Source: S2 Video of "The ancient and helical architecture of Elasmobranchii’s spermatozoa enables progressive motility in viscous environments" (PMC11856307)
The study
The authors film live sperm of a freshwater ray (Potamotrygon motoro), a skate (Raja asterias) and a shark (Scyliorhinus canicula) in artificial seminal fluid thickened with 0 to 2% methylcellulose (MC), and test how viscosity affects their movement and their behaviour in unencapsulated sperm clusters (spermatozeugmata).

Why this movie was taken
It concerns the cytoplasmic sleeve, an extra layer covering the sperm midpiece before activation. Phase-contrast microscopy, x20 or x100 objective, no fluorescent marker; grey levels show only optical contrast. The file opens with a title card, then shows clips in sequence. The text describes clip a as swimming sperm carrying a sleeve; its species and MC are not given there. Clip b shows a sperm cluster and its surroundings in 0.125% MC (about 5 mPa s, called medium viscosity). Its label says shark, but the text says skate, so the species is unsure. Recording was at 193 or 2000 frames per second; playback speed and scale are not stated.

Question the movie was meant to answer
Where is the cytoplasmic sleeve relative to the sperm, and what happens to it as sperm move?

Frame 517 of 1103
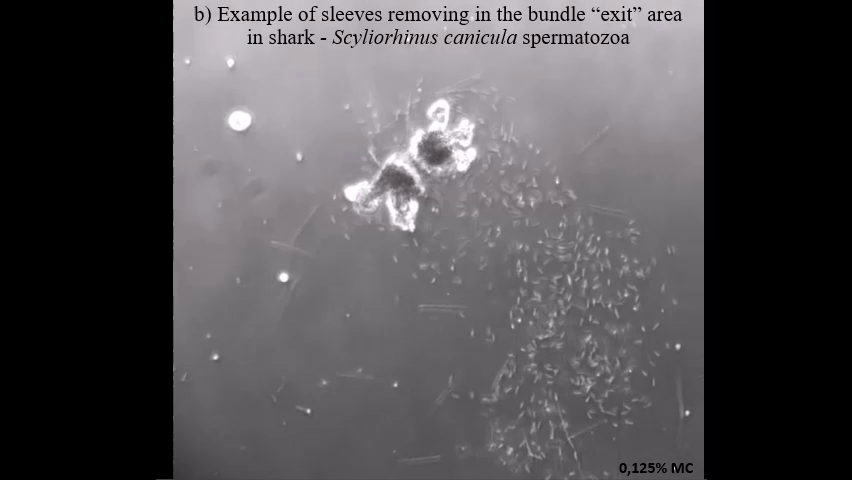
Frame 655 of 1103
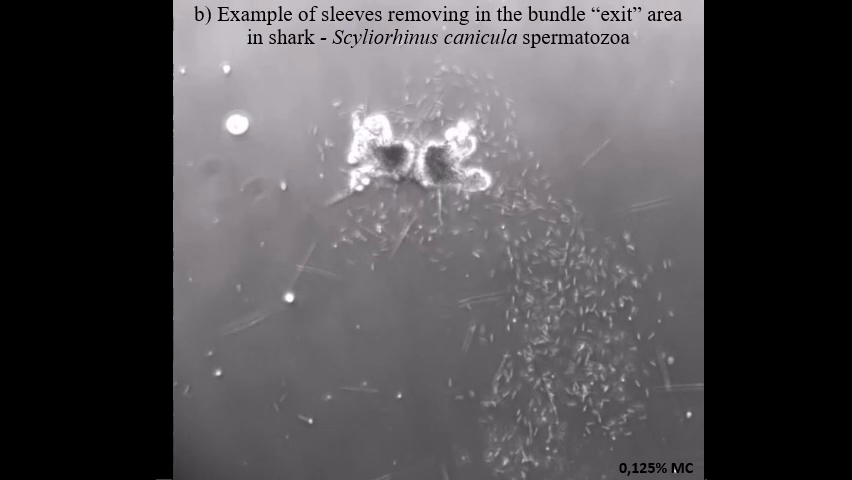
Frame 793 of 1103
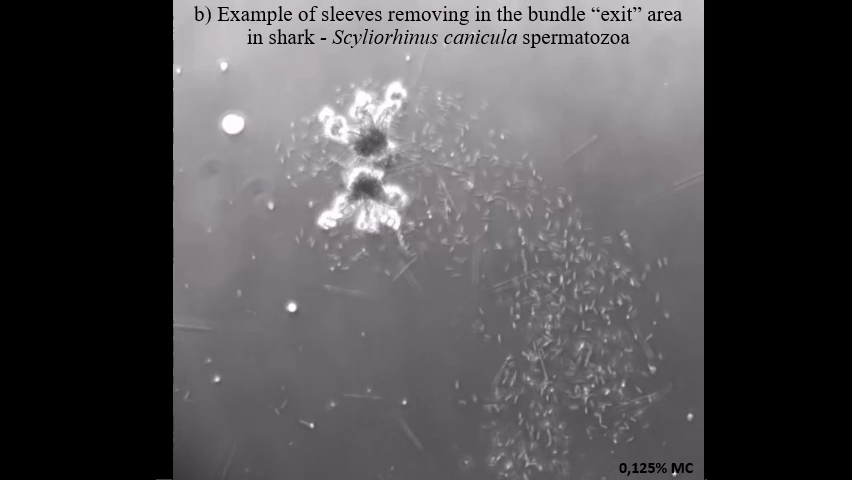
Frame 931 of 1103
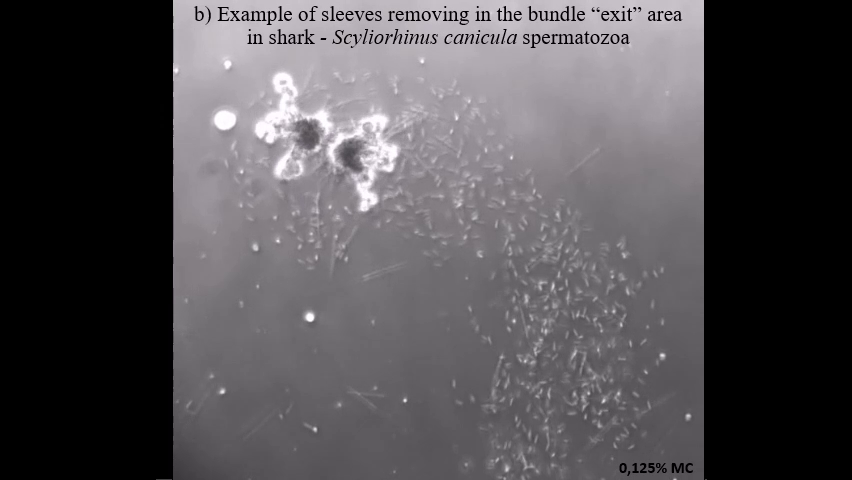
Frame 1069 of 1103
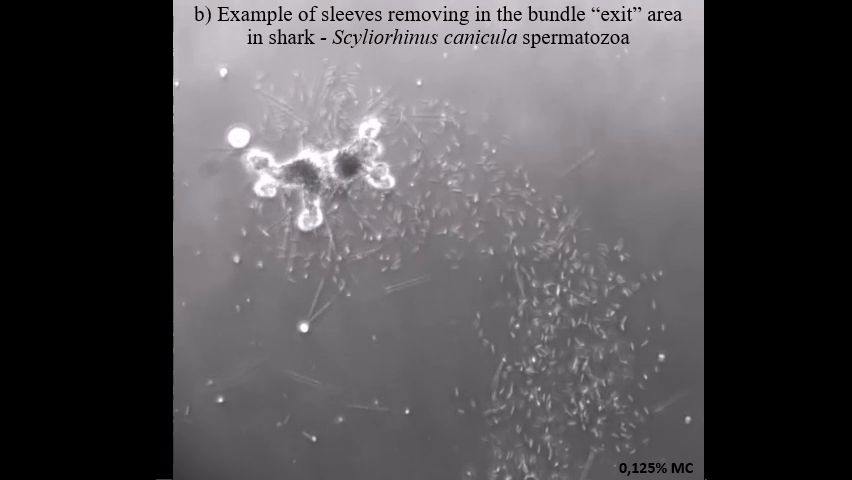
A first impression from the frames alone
Loose particles orbit with the turning pair and turn back near the end. Frames: a small particle beside the pair moves steadily along an arc in the pair's rotation sense from frame 517 to about 1022. A brighter one further out moves the same general way. Both retreat slightly by frame 1084, around the pair's own reversal. Inference: the pair drags fluid in a circulating flow, which would redistribute floating rods and weaken rod counts as evidence of shedding. Other particles also shift sideways late, so general drift may contribute. The unmoving trail may rest on the glass and be a poor flow monitor.

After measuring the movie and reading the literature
Joined sperm clusters pump fluid, moving shed rods
In one clip, fluid is drawn in at both ends of two joined sperm clusters and leaves sideways at their waist, and this flow turns with the pair and makes most nearby rods, including the trail that looked still, move in loops.

Tests that failed or could not be run come first. A flow fitted on the trail side does not predict motion on the left, where the first reader's particles lie (R2 0.07, correlation 0.54), and the path of particle A is poorly predicted (R2 0.15). Beat direction is undersampled. No other movie shows such a pair.

Clip b shows two sperm clusters joined at their dark cores, flagellar bundles curling outward, turning among hundreds of rods that the authors call shed sleeves. The first reader saw two particles follow the turning pair and retreat near the end, proposed a dragged circulating flow, and took the trail to be still.

The movements are real but described too simply. A advances about 40 degrees around the mean pair centre while spiralling outward from 72 to 168 pixels; B advances about 17. Both slip back 2-3 degrees. Five of five hand-picked particles turn between frames 979 and 1033, before the pair reverses near 1045 and around its stall. The trail is not still: its rods loop, widely near the pair and little far away.

In a frame turning with the pair, fluid enters along the line through both cores and leaves at the waist. The inward sign holds in 14 of 14 time windows; the axis lies within 9 degrees of the cores in 12, and 17-22 degrees off in the last two. On held-out tracks this four-lobed flow beats drift in 530 of 664 and swirl tied to rotation in 521; it fails to help 134. It raises explained variance from 9% to 48%, or 57% with displacement by the moving pair. A 45-degree offset, a fixed axis or reversed rotation removes nearly all the gain.

Swirl is present early but turns negative while the pair still rotates forward, so rotation does not set it. On the left, four-lobed flow and displacement by the moving pair count about equally (0.25 and 0.26). The named particles thus reflect drift, pumping, displacement and some swirl. The first reader was right that rods are redistributed and that drift contributes, but not about the dominant flow or the trail.

Seen: an axis-locked flow around one pair in one focal plane. Inferred: that beating bundles drive it. Untested: why polarity is inward at the flagellar ends, although the paper describes head-to-tail waves, and tip-to-head waves during release, in skate.

The source passages and figures opened report no flow. Nearest opened work is theory of stable, opposite-facing puller dumbbells (PMC6356347) and vortex flow in semen (PMC5095218). What remains new is the measured flow around joined elasmobranch clusters.

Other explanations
(1) Circulating flow dragged by rotation (first reader). FOR: A and B advance in the pair's sense; fitted swirl is positive in 8 of 14 windows and reaches 10-13 px/100 frames at 100 px in 557-717, about a third of the four-lobed amplitude; tangential motion on the left is anticlockwise early. AGAINST: swirl turns negative (-2 to -13) in four windows from 797 to 957 while the pair still turns anticlockwise, so it does not follow rotation; tied to rotation rate it adds 0.01 of variance and beats drift in 332 of 664 tracks, i.e. chance. As dominant flow 5%; as a minor early part on the left, plausible.
(2) Uniform or stage drift. FOR: about -20 px of y displacement by 985, against -99 observed for A and -48 for B. AGAINST: 9% of variance; motion falls steeply with distance. Real minor part; sole cause below 2%.
(3) Displacement by the translating pair. FOR: fit from 0.48 to 0.57; better than four-lobed flow in 196 of 664 tracks; equal to it left/below. AGAINST: 0.25 alone. Real second part, about 40% likely to be equal or larger for A and B.
(4) Trail stuck to glass. AGAINST: trail rods loop with the field (trail side 0.73). Rejected for most rods; individual stuck rods not excluded.
(5) Rods are swimming sperm. AGAINST: one pair-locked field describes hundreds. Below 5%.
(6) Reversed playback, which would flip polarity. AGAINST: rods spread with time and the trail lies behind the pair. About 4%, inferred.

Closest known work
Nearest opened: PMC6356347 (opened in part), theory of two joined model swimmers: pullers facing opposite ways form a stable dumbbell with zero swimming speed. Same geometry; it has no sperm and no measurement, and the present pair does turn and shift.
PMC5095218 (opened in part): dense semen in a ring rotates as a vortex, followed with beads. Same: sperm-driven flow shown by tracers. Different: confined swirl of free sperm.
PMC11856307 (source, opened): same clip, no flow analysis.
Not opened, abstract openings only: PMC13086583, PMC13538562 (pushers, pullers, torque dipoles), PMC5908526, PMC9591104, PMC9338266 (sperm suspensions and bundles).
What is left as new: a tracer-measured flow around a joined pair of elasmobranch sperm clusters, with its polarity. Measured puller flows of algae are known to me from memory; a check did not retrieve such a paper.

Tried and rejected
First core tracking failed after about frame 770; replaced by a check. The large blob is saturated and its track jumped; not used. Wave direction along bundles: inward/outward power 0.84-1.48, autocorrelation mostly near zero between kept frames, so beat direction is unreadable. Fall-off powers 1 to 3.5 fit similarly (0.42-0.48), so wall or confinement type is undetermined. 'Nearly torque-free' (my first draft) is dropped: per-window swirl is up to 13 px/100 frames and changes sign, which a single coefficient hid. The idea that one field explains both sides is dropped: spatial transfer failed. Tracks first seen near the waist against the ends (116 against 70) mix release with re-detection; no release site claimed. S1 tracking is not a control. No scale or time base, so no absolute speeds.

